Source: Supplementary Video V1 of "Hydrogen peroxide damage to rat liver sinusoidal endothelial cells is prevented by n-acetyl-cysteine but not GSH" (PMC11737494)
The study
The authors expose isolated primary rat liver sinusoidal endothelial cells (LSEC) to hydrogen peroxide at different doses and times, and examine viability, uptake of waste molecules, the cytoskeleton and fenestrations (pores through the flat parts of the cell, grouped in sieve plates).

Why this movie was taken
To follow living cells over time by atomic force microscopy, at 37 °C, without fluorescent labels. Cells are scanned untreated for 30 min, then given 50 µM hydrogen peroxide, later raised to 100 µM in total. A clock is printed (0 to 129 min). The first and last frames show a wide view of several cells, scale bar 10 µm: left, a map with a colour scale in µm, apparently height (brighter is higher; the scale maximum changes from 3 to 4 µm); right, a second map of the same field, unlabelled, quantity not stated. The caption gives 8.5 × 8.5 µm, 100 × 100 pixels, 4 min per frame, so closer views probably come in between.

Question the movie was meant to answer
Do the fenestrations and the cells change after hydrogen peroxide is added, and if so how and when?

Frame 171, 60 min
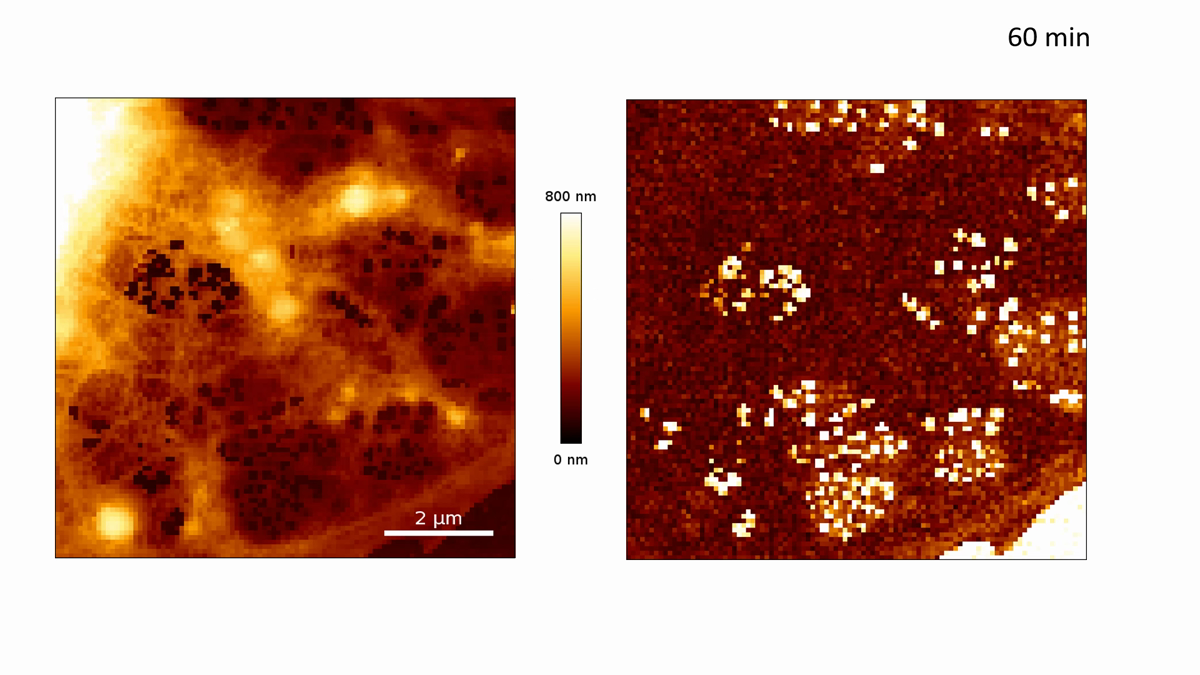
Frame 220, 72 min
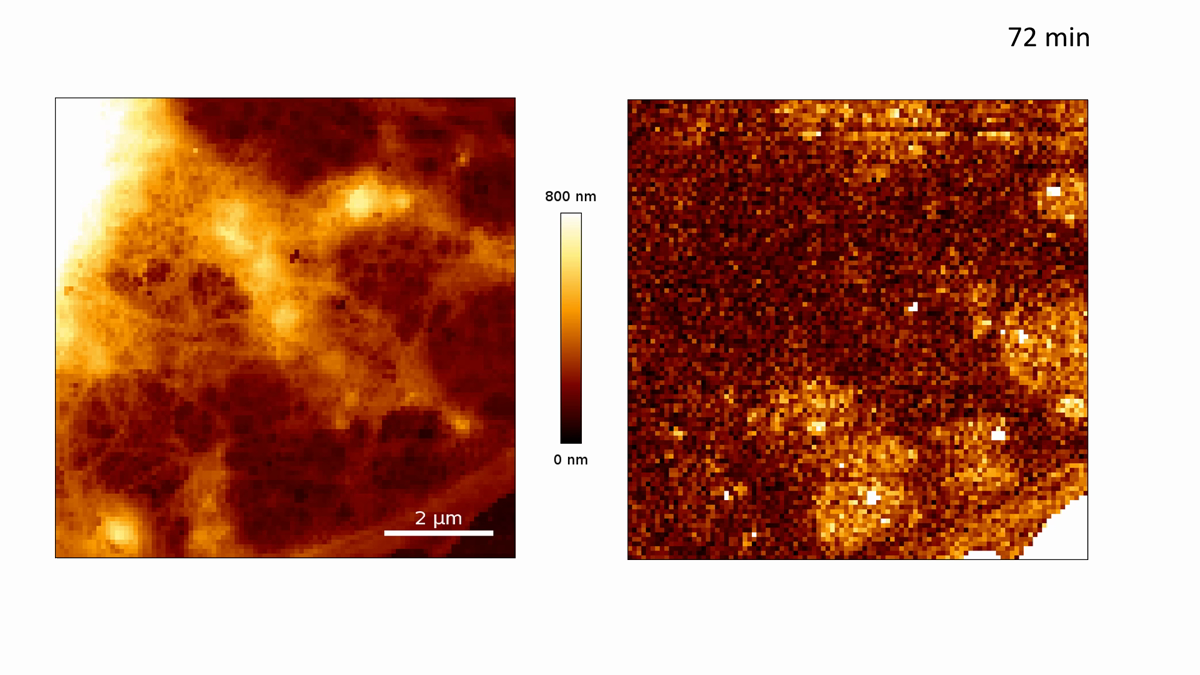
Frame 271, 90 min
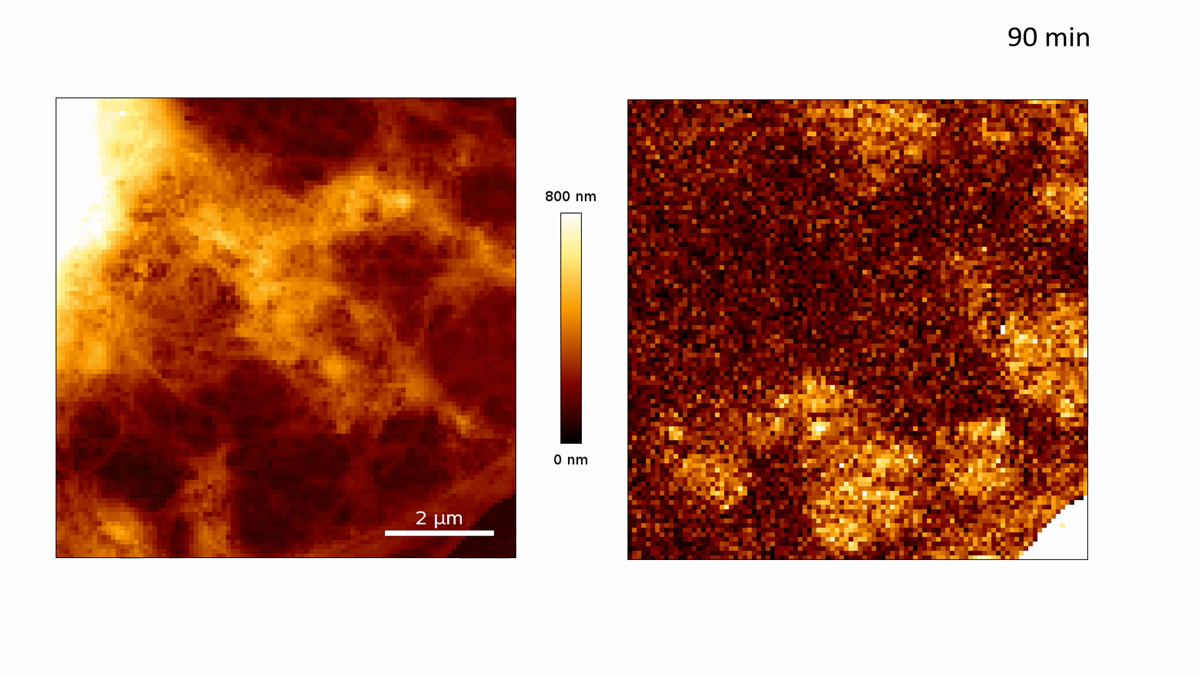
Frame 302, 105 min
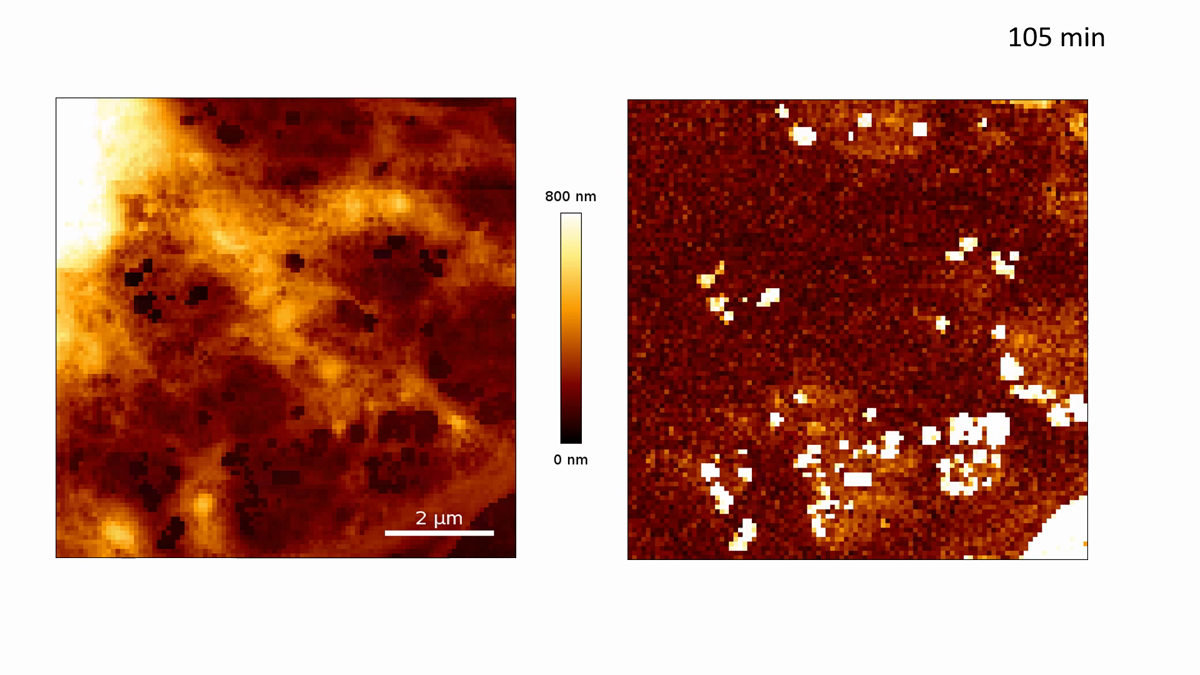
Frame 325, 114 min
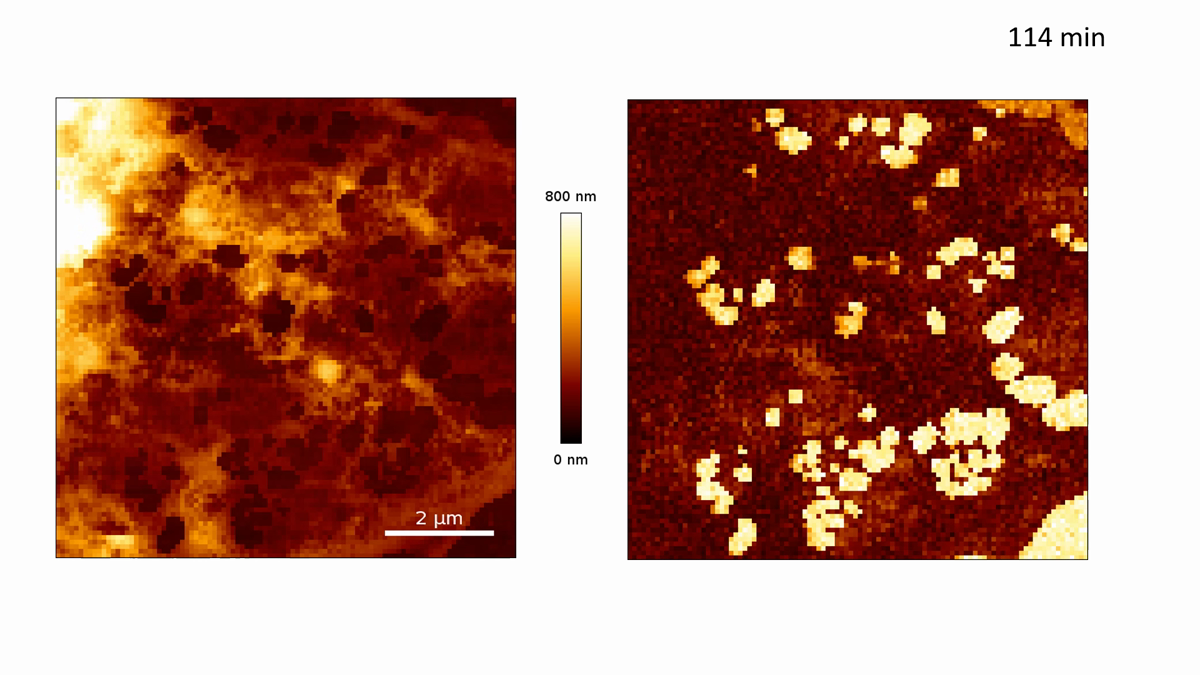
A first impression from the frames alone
After the general closure, openings return at the same sites, even outside sieve plates. Seen: under 50 µM an arc of pores forms beyond the ridge, joins into a slit by about 63-66 min and is lost by about 69-72 min. A dark opening returns at the same place in the sheet from 93 min. An isolated pit in the ridge flank is visible at 60-72 min, is not clear while the sheet is sealed, and is back at the same place from 93 min. The sheet hardly moves from 72 to 105 min, so positions can be compared directly. Inference: closing left a local mark, such as a remnant actin-spectrin ring, a thin membrane diaphragm or a weak spot, which the later holes reuse. This would mean closure covers a pore without dismantling its frame, and that some late holes are old pores reopening and not random tears. Two sites are few, and both lie in otherwise pore-poor cytoplasm.

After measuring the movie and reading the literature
Some closed pores may reopen in place
In one field of living liver vessel-lining cells, after hydrogen peroxide had closed nearly all pores, 26-28 of 49 returning openings lay within about 0.1 micrometre of a recently closed pore, where about 20 would be expected from sheet thickness alone, so reopening in place is likely for some pores but not firmly shown.

In this movie pores of liver sinusoidal endothelial cells disappear after a second dose of peroxide, stay absent for some 20 minutes, and return. The first reader saw two openings come back in place and proposed that closure leaves a mark.

The decisive limit comes first. I rebuilt the 100 × 100 pixel scans (85 nm per pixel) and compared openings before and after the seal. Of 49 that returned, 28 lie within one pixel of an opening seen at 60-69 minutes, when the maps are aligned at their best match. Without that tuning it is 26, against about 20 expected from sites of equal height and brightness (p = 0.06). Giving displaced maps the same freedom still favours memory, 59% against 34 ± 9%, but that test does not match thickness. The excess sits in two groups of plates at the bottom (15 of 16 openings); another group gives 1 of 7. So reopening in place is likely for some pores, and not shown as a rule.

Of the two named sites, the isolated pit does return, one pixel from where it was, though only the height map shows it until about 114 minutes; it may be a pit and not a pore. The slit is less clean: it lasts until 75 minutes, a depression returns at 93, but the firm opening at 105 lies six pixels off, at the slit's other end. The sealing followed 100 µM, not 50 µM.

What mark might there be? In the sealed stage, 81 old pore sites keep a mean dent of 27 nm, absent four pixels away. A cytoskeletal ring under fused membrane fits, and the paper says such rings stay visible while pores are closed. A plain thin spot fits almost as well: matching the dent weakens the excess (p 0.01 to 0.25), and dent depth does not tell which old sites reopen. A probe that missed tiny pores is less likely, since the cell edge and fine relief stay sharp, although noise in the right-hand map doubles. The SEM figure shows fewer pores at half an hour and a partial return, but many remain at 100 µM. Cause and molecule are untested; Fig. 5 shows actin only at two hours.

The kind of event is known: a review of live AFM work states that fenestrae close and re-open and can blink when spectrin is disturbed. What this adds is a borderline positional count in one field. The raw scans of Supplemental Figure S3, aligned on fixed landmarks, would decide it.

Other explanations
(a) Thin spots: holes open where the sheet is thinnest, before and after, with no retained frame. About 30%. For: dent and low height predict new openings (logit 0.72 and -1.02), and the excess shrinks with matching. Against: some excess remains in most settings. A ring under membrane would itself look like a dent, so the two are hard to separate.
(b) Pores never closed and the probe missed them. About 12%. For: right-map noise in the cell body doubles in the sealed stage (30-35 to 51-70), returning openings begin very small, dents persist. Against: the cell edge falls from about 750 to 280-380 within one pixel in every scan from 55 to 99 min, and fine height detail is not lost (14.3 nm before and during sealing up to 84 min, 16-18 after); the authors' SEM gives lower fenestration frequency at 0.5 h and partial return at 1 h (Fig. 3H). Their 100 µM 0.5 h panel (Fig. 3E) still shows many pores, so SEM does not prove that every pore seals. The edge test may not detect failure in ~150 nm pores.
(c) Chance. About 8%: one field, clustered holes, non-independent scans; for the two named sites alone it is not excluded.
Drift or copied scans: rejected.

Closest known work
Nearest: PMC7311612 (passages opened), a review of live AFM work. Same: individual fenestrae can close and re-open, rings are very stable, disturbing spectrin causes "blinking". Differs: no peroxide and, in passages read, no count of site reuse after a field-wide sealed stage. What is left as new is only that count, at borderline strength.
PMC5554186 (passages opened): under antimycin A pores close and rings remain partly visible; no reopening in passages read.
PMC12781066 (passages opened): illumination-generated ROS arrests fenestrations; enlargement reversible; no site reuse found.
PMC9456121 (abstract passage): after MLCK inhibition closed fenestrations cannot be reopened with other agents; no site map in that passage.
PMC11556108 (passages opened): spectrin in rings; no site reuse found.
PMC5490010, PMC10959525 (not opened): transcellular tunnels of another kind. The primary papers cited by the review (Zapotoczny 2019a,b) were not found by search.

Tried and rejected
Memory in early but not late openings: dropped; at 105-108 min it is 3 of 8 with the tuned shift and 5 of 8 without. Memory across all plates: dropped, right-middle 1/7 and left plate 2/6. Thick cytoplasm alone: no consistent effect, p 0.004-0.12 outside the left plate with 10-51 matched openings, 0.07-0.38 with dent matching; thin sheet in the height map is clearer (61-78% vs 33-34%, p≤0.002) but uses the tuned shift. Map of 40 min against returning openings: 31% vs 19±7%, matched p=0.29; 49-55 min: 49% vs 26±9%, matched p=0.14. First hole-level test counted sealed-stage noise as openings and was replaced. Dent depth as predictor of which old sites reopen: none. The right-hand map's quantity is unstated and served only as a contrast signal.

